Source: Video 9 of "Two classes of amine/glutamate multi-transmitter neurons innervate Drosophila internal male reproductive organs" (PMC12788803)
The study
The authors map the neurons, transmitters and receptors of the male reproductive tract (testes, seminal vesicles, accessory glands, ejaculatory duct, ejaculatory bulb) and test what the neurons contribute to fertility. The organs filmed here, the paired accessory glands, make most of the seminal fluid and are ensheathed by innervated muscle over a secretory epithelium.

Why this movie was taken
It belongs to a set of calcium-imaging movies of muscle activity in different parts of the tract. The flies carry MHC-GCAMP8m, a calcium sensor expressed in muscle under the myosin heavy chain promoter (brighter when calcium rises). It is a single greyscale panel with no labels, clock or scale bar. The caption names the accessory gland, but nothing in the frames marks which structure that is. No stimulus is described; the preparation, frame interval and scale are not stated. The file has 714 frames, about 238 of them distinct.

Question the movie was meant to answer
What muscle calcium activity and movement, if any, occur in the accessory gland, and how are they distributed in space and time?

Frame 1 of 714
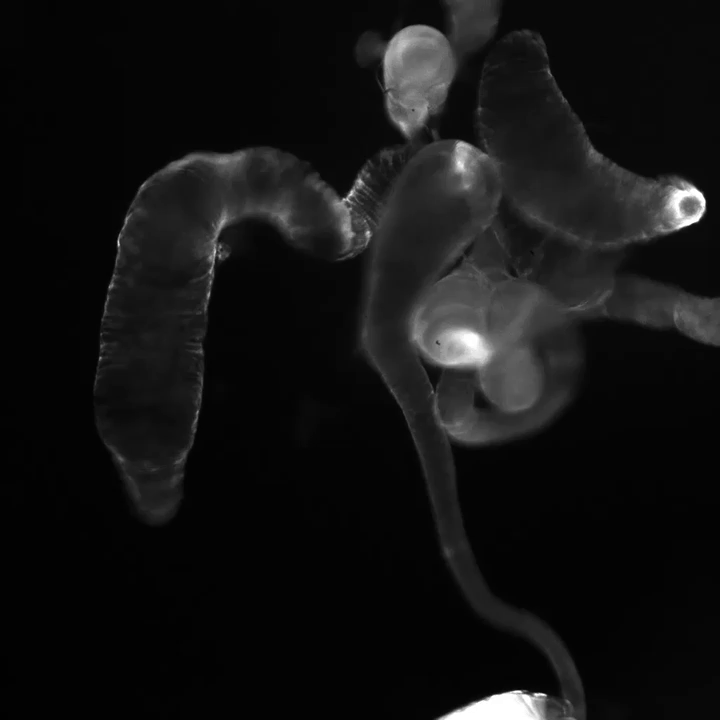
The male tract lies spread out, its muscle sheath reporting calcium through MHC-GCaMP8m. By shape, the two broad, blunt sacs are probably the paired accessory glands. The wide central tube that narrows into a long stalk is probably the ejaculatory duct, running to the very bright ejaculatory bulb at the frame edge, and the coils beside it are probably testis, with a seminal vesicle nearby.

In each gland, a secretory epithelium fills the lumen with seminal fluid. Motor neurons can drive the thin muscle sheath around it, where rising calcium triggers the shortening that squeezes fluid toward the duct. With no stimulus described, the movie asks whether this muscle fires and moves by itself, and whether it does so locally, in waves or all at once.

At this moment the gland sheath is mostly dim, with sensor signal along the edges and in fine crosswise striations, as expected of a thin layer of hoop-like fibres seen edge-on. The exception is the narrow tip of one gland, a bright ring around a dark centre: probably a local calcium rise in constricted muscle, though damage or tissue viewed end-on could look similar. The duct stalk is faint and smooth. One frame cannot separate active calcium from differences in sensor level or muscle thickness.

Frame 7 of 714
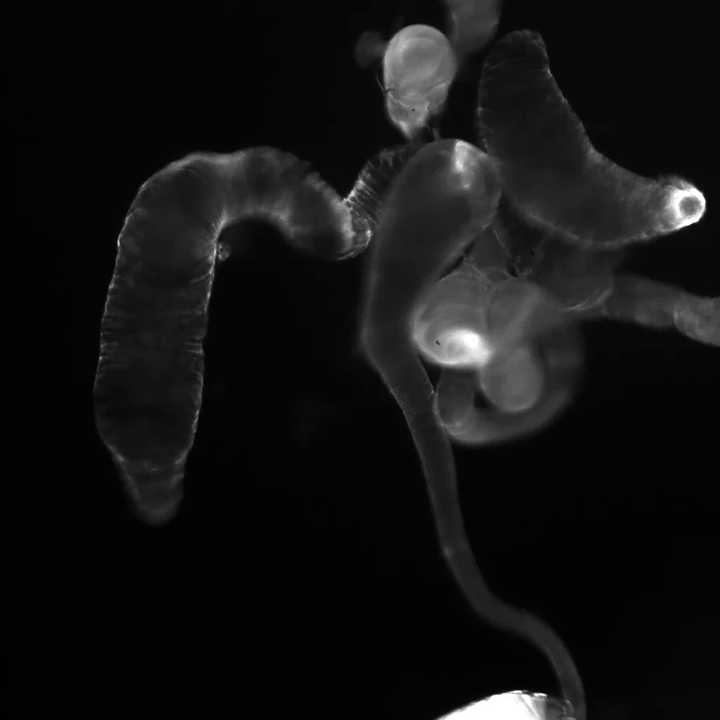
The gland muscle is essentially at rest over this short interval, which spans only about two new distinct images. Both sacs keep their outline and width, their crosswise striations keep their spacing, and no calcium rise appears or travels along the sheath. The bright ring at the narrow tip of one gland also persists with nearly the same size and brightness. It is therefore not a flash ending within these frames, though sustained contraction, damaged muscle that leaks calcium in, and a dense end-on view all remain possible.

The wide upper part of the probable ejaculatory duct and the neighbouring coil shift very slightly, without a matching change in sensor signal. That looks more like passive tugging or drift than contraction of their own muscle. So little time has passed that this quiet gives only a baseline. It does not rule out intermittent activity.

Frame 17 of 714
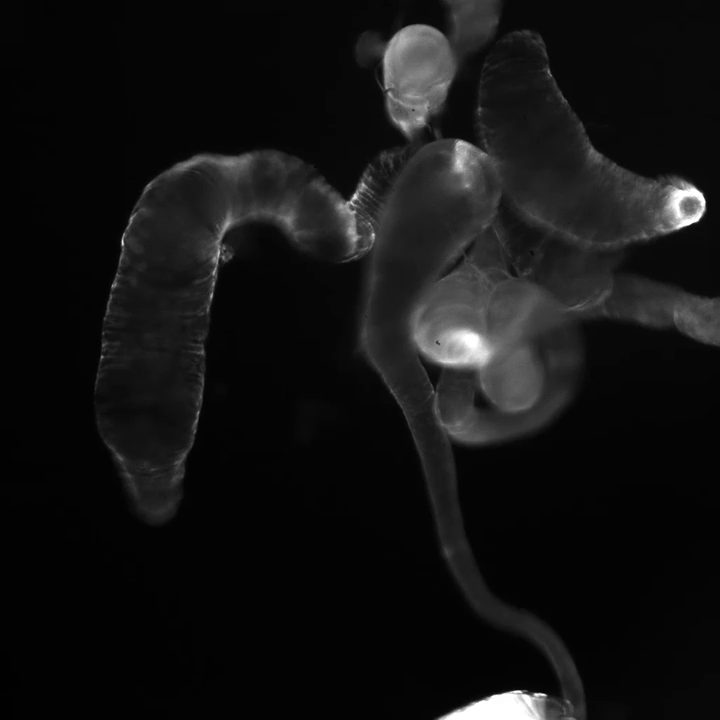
One gland now shows small activity at both ends. At its tapered far tip, a belt of hoop-like fibres brightens by about a tenth within one or two images, then begins to fade, while the tip itself stays in place. A sudden rise with a slower fall is what a brief MHC-GCaMP8m calcium transient looks like, so this is probably local firing of the sheath muscle, confined to the tip's shoulder.

Over the same images the arched, duct-side half shifts toward the ejaculatory duct by about 4 to 6% of the gland's width, and its bend sinks a little. Most of the shift comes partway through and then holds. The other gland and the duct stalk barely move, so this is not drift of the whole preparation. The gland wall probably shortened slightly, or the finely ridged neck at its base pulled on it, though hidden tissue could tug it passively.

The sac does not narrow and no wave links the tip to the arch, so there is no sign of a ring-like squeeze pushing fluid along. The other gland's bright tip persists unchanged, which makes a brief calcium transient there less likely.

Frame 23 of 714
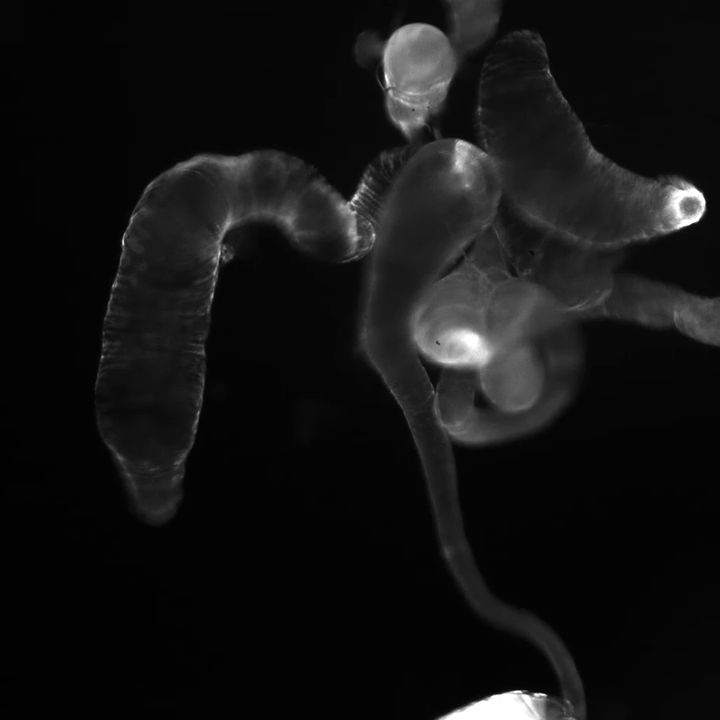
The small rounded organ beside the gland bases becomes active first in this short interval. The fibres across its waist brighten by about a quarter and stand out as bands, while its domed end has hardly moved. Brightening before much movement fits calcium rising in waist muscle, though bands bunching or coming into focus could add to it.

The gland that moved has not relaxed back, and its arched half and ridged neck creep only slightly further. The earlier shift therefore did not reverse as a very brief twitch would. The muscle may be holding a slight shortening or relaxing slowly, or the sac was passively moved and settled. About two new distinct images are too few to choose between these.

The belt at this gland's tip keeps fading toward its starting level with no new MHC-GCaMP8m flash, so the tip event was transient while the shift was not. Neither sac narrows, and the other gland's bright tip and the duct stalk look unchanged.

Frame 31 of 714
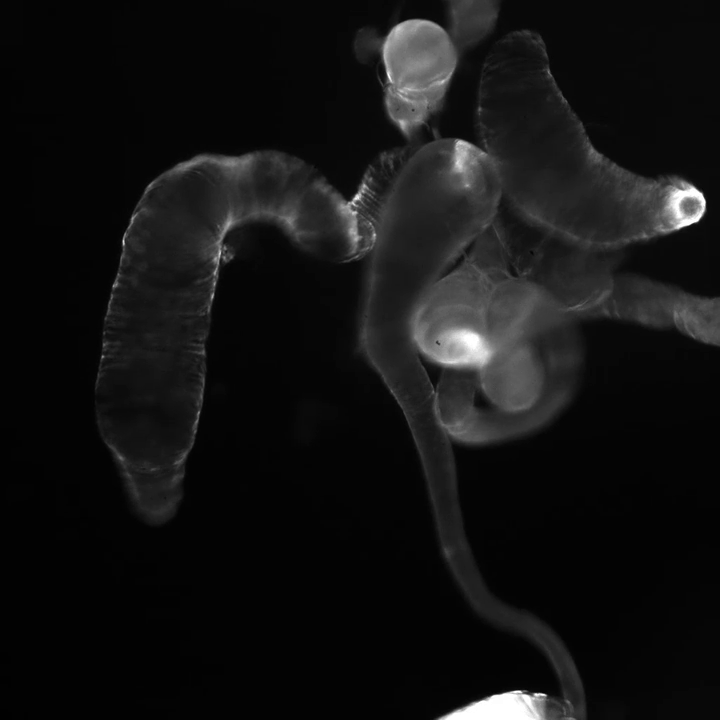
The small rounded organ, strongly labelled beside the gland bases, now changes shape. It may be a seminal vesicle or part of a testis, but its identity is uncertain. Its domed end lifts slightly away from the ducts, the bright bands across its waist move with it, and the join to the tapered base looks more sharply pinched, while the tip of that base stays nearly put. Most of the change comes early and then holds.

The waist bands had brightened just before this lift, and now stay bright while MHC-GCaMP8m rises no further. That order suggests the waist muscle tightened, but tilting or a pull from the tissue beyond, which also shifts a little, would look similar.

Both gland sheaths stay quiet: the earlier shift has still not reversed, neither sac narrows, and no calcium wave or new tip flash appears. At least here, the glands do not move along with this organ.

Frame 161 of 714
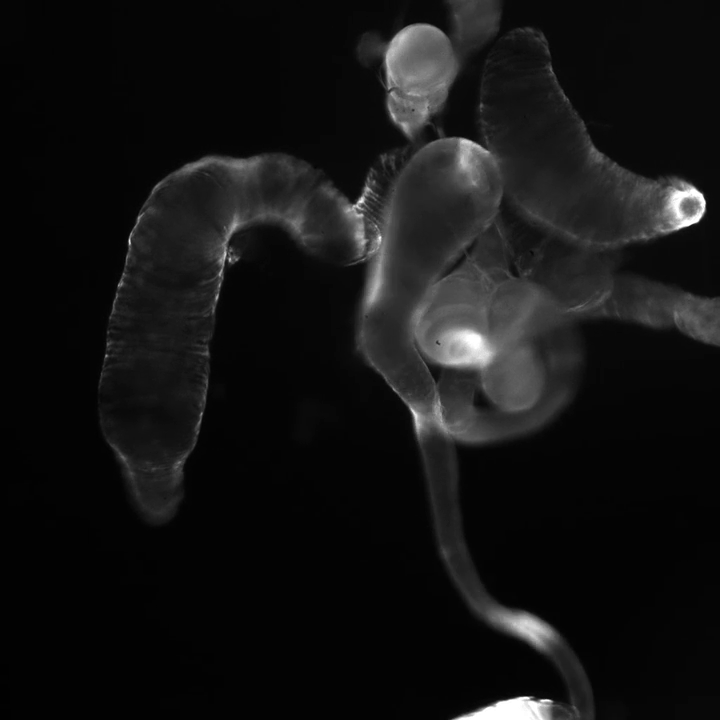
The ejaculatory duct's muscle, quiet until about frame 77, is now running repeated peristaltic waves toward the bulb. The first begins as an MHC-GCaMP8m flash in the dome-shaped upper end, runs down the outer wall and reaches the bend about nine images later. The dome then flashes about every six images, but only about every second flash launches a wave, as if the muscle below cannot follow each one. Bands move at similar speed in the wide part and upper stalk, and nearly twice as fast in the lower stalk. The duct pinches at the active band near its bend, which would push fluid toward the bulb. Muscle pacemaking or nerve drive could set the rhythm.

One gland has its own activity: the belt at its far tip flashes around frames 41, 62, 83, 117 and 149, by up to about 40%, at changing phases of the duct cycle. The calcium stays at the tip; no band crosses either sheath. This gland's arched half took a second step toward the duct near frame 35, before the duct woke, so duct waves did not cause it.

The small rounded organ settles from its first pinch, and its domed cap flashes near frames 71 and 137.

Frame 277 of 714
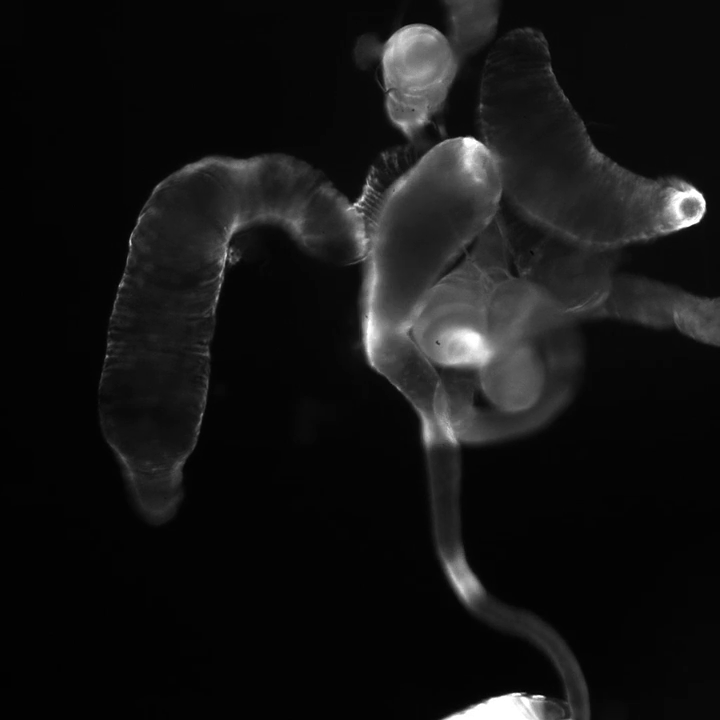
The ejaculatory duct's peristalsis continues in the same direction and speeds up, the interval near the bend shortening from about 11 images to 8. At times three waves coexist, and a pinch still accompanies each band near the bend.

The starting point is changing. The dome still flashes about every six images and alternate flashes still run down the outer wall, but ever more slowly. The muscle just above the bend now lights before those waves arrive, and at frame 277 it does so within about two images of a dome flash, too soon for travel from the dome. This zone can probably start waves itself, as a second pacemaker or separate nerve target.

Partway down the stalk each band slows, shrinks to about half its length and loses roughly a quarter of its peak MHC-GCaMP8m signal, then broadens, brightens and moves on. Coupling may weaken at a muscle boundary there, or local nerve input may boost the wave beyond it.

The gland's far tip keeps flashing, every 7 to 10 images and out of step with the duct, while the rest of both gland sheaths stays quiet. The small rounded organ shows concentric bands as its domed cap brightens again, probably a calcium rise.

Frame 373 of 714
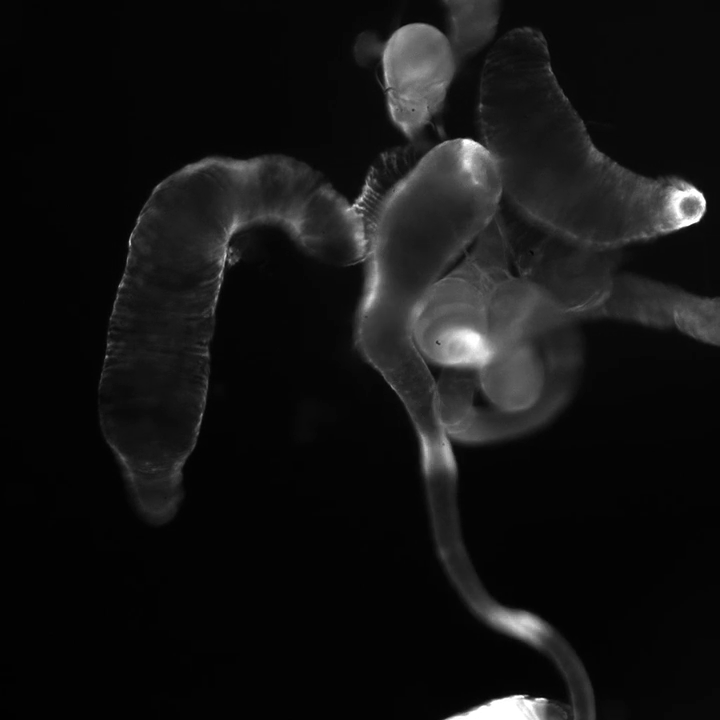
The ejaculatory duct is still running peristaltic waves toward the bulb, now about every 11 images, slower than its fastest pace of 8. The dome flashes less often, three times in this interval, and its signal no longer leads the waves. Calcium launched from the dome creeps down the outer wall and fades or stalls above the bend. In the last cycle MHC-GCaMP8m rises just above the bend only about two images after a dome flash, while the dome's own wave is still high on the wall. The zone above the bend is therefore starting this wave itself, unless a shared nerve input drives both places.

Bands still slow, shorten and dim moderately at the same mid-stalk place, then run on at about one and a half times their upper-stalk pace, lengthening and brightening. The recurrence favours a fixed feature of the muscle or its innervation over chance weakening of one wave.

The small rounded organ's cap brightens near frame 337 and its waist bands peak a few images later, then fade as it ends smoother and less pinched. The gland's far tip flashes four more times, about every 7 to 8 images. Elsewhere both gland sheaths stay quiet beside the active duct.

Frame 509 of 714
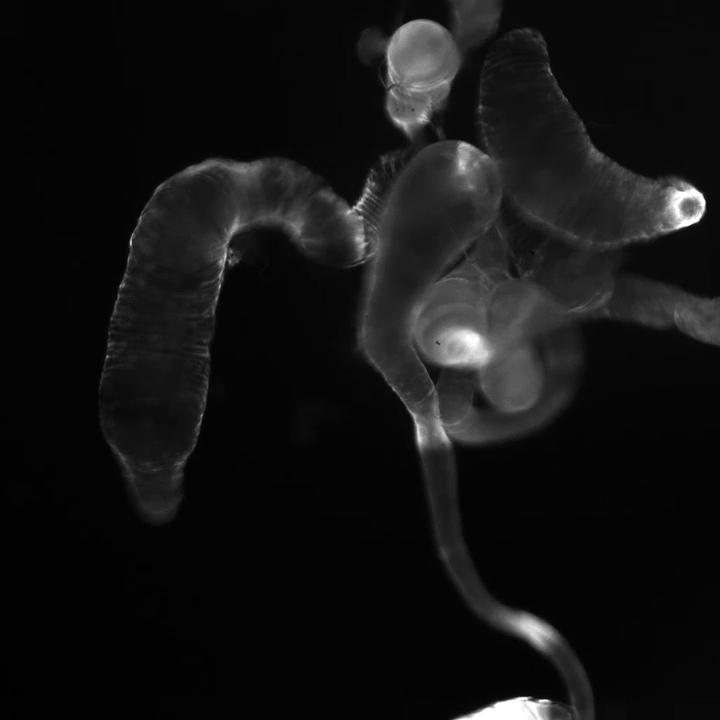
The ejaculatory duct's dome falls silent: it does not flash again after the one at about frame 367, yet waves keep coming. Each now begins as an MHC-GCaMP8m rise in the wall just above the bend, so the dome is not needed to start one. Either that zone is now the pacemaker, or it alone still receives effective nerve drive. The interval lengthens from about 10 images to nearly 13. Bands still slow and shorten at mid-stalk, then lengthen and move on. In the wide duct calcium rises sharply at each band's front and fades gradually behind it, suggesting fast entry or release and slower clearance.

The small rounded organ is active again. Its domed cap brightens by nearly half at about frame 469; about ten images later its waist pinches, sharp bright bands appear there and the dome rounds up, much as in the first episode. The duct is at a similar stage to frame 373, when the organ was relaxing, so the two are not locked beat for beat.

The gland's far tip becomes sparse, with a weak flash near frame 383 and clear ones near 417 and 475. Both sheaths otherwise show no wave or narrowing, and the other gland's bright tip persists.

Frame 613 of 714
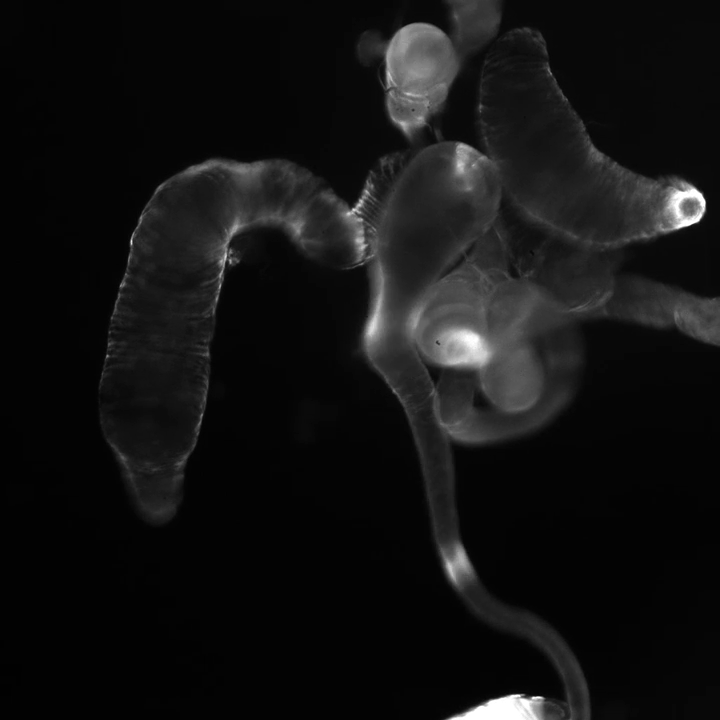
The ejaculatory duct is still pumping toward the bulb, with each wave again starting just above the bend while the dome stays silent. As the older wave works down the stalk, MHC-GCaMP8m rises along the wide duct's wall just above the bend, then intensifies at the bend while the tube narrows there. Calcium and constriction therefore arise together at this starting zone, though pacemaking muscle and nerve drive remain equally possible.

The older wave again slows and shortens at mid-stalk, then brightens as it moves on, so that local difference persists. The rhythm is clearly slowing: successive waves at the bend are about 13, then 14, then 17 images apart. Band speed and brightness hardly change, so the drive that starts waves is weakening more than the muscle's ability to conduct them.

The small rounded organ is lower and less sharply pinched than at its second tightening, so that episode also reversed. The flashing belt at one gland's far tip has fallen silent, with no flash in this interval. Both glands now keep their shape without any resolvable calcium event beside a still-active duct.

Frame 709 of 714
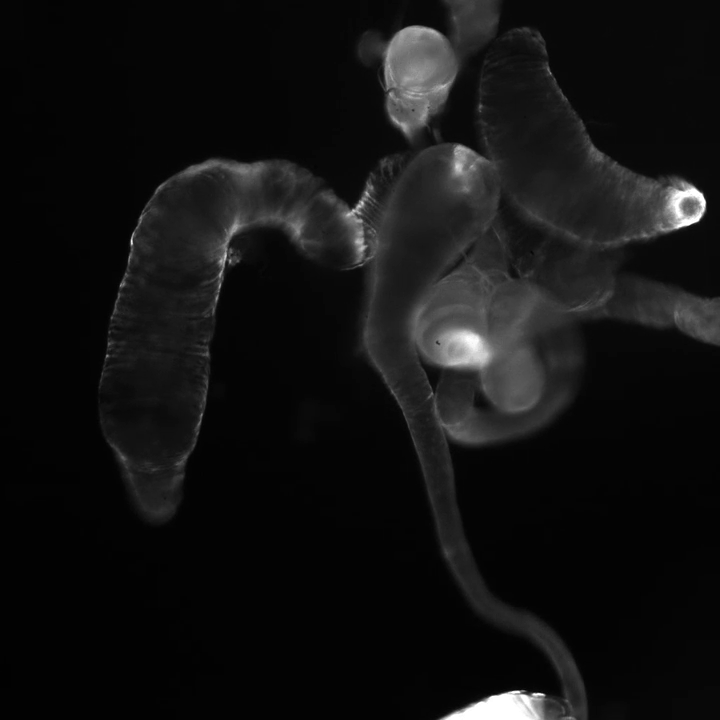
The ejaculatory duct's peristalsis has stopped, at least for now. The last MHC-GCaMP8m band runs down the lower stalk into the bulb with nothing behind it. No new band has formed above the bend for about 33 images, nearly twice the longest earlier gap, the pinch at the bend is gone, and the stalk dims as calcium clears. The final wave finished its run at full brightness, so the failure is probably in starting waves, not conducting them: the zone above the bend, or its nerve drive, has paused. With the quiet start and the progressive slowing, this suggests a bout of pumping that winds down, though fatigue or a declining preparation could also end it. The dome keeps only its steady bright patch, without flashes.

The bulb's visible edge, which had jerked as waves arrived, settles near its starting place. A faint fixed spot on the stalk wall, where waves used to slow, may mark a muscle junction.

The small rounded organ's waist bands reappear late while the duct is silent, further evidence of independent control. Both gland sheaths remain still, without calcium waves or distinct tip flashes.

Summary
MHC-GCaMP8m reports separate spontaneous muscle rhythms in this probable male tract. The probable ejaculatory duct is quiet until about frame 77, then sends 16 peristaltic waves toward the bulb, the last reaching it near frame 690. Calcium and pinching coincide near the bend, although fluid flow is not visible. Near the bend, the interval shortens irregularly from 33 to 24 frames by about frame 281, then lengthens to 52. No wave starts after about frame 610, nearly twice the longest earlier gap, so the bout has stopped, at least for now.

The starting site moves. The first waves run down from the dome, which flashes about every 18 frames but launches a wave only about every second time. From about frame 200 the zone just above the bend increasingly fires by itself. The dome is silent after 367, yet waves continue. Muscle pacemaking or nerve drive could set either site.

One probable accessory gland flashes repeatedly at its far tip, and the small rounded organ flashes and tightens on its own schedule.

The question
If the two blunt sacs are the accessory glands, one shows weak, local muscle calcium activity. A belt of fibres at its tapered tip brightens by roughly a tenth to 40% about 17 times between frames 11 and 475, typically 20 to 30 frames apart, then falls silent. Frames 83 and 149 show this best. The tip moves too little to explain it, and the flashes drift through the duct cycle, so they are not driven beat for beat by the duct.

The activity does not spread: the gland body varies by only a few percent, with no travelling wave or ring-like squeeze. By contrast, in another accessory gland movie from this study a gland's sheath repeatedly brightens, at most to nearly double, so a comparable event here should have been visible. The arched half of the same gland shifts toward the duct in steps near frames 11 and 35, before duct waves begin, and stays there. Its wall or neck may have shortened, or been pulled. The other gland shows only small rocking, probably passive, and its bright tip persists. Without a stimulus, the glands' capacity to contract is untested.

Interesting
1. The wave-starting site shifts from the dome to just above the bend, and the rhythm then slows and stops. This could be one pacemaker failing and a second taking over, or changing nerve drive. The shift is clear; its cause is not. Silencing the motor neurons, or cutting the duct between the two sites, would test it.

2. Waves slow and lose about a quarter of their peak signal at the same mid-stalk place, beside a faint fixed spot, then recover and run about one and a half times faster. This may mark a muscle boundary with weak coupling, or local innervation. I am confident of the site, but not the mechanism. Staining muscle, gap junctions and nerve terminals there, then blocking gap junctions, would test it.

3. The gland tip and the small rounded organ have their own timing. The organ's cap flashes near frames 71, 137 and 469, the last about ten images before its waist pinches. Each may have its own pacemaker or nerve input. I am fairly sure they are independent of the duct beat for beat, though tilting could contribute to the organ's shape change. Longer recordings, with each part isolated from the duct, would show whether these rhythms are intrinsic.

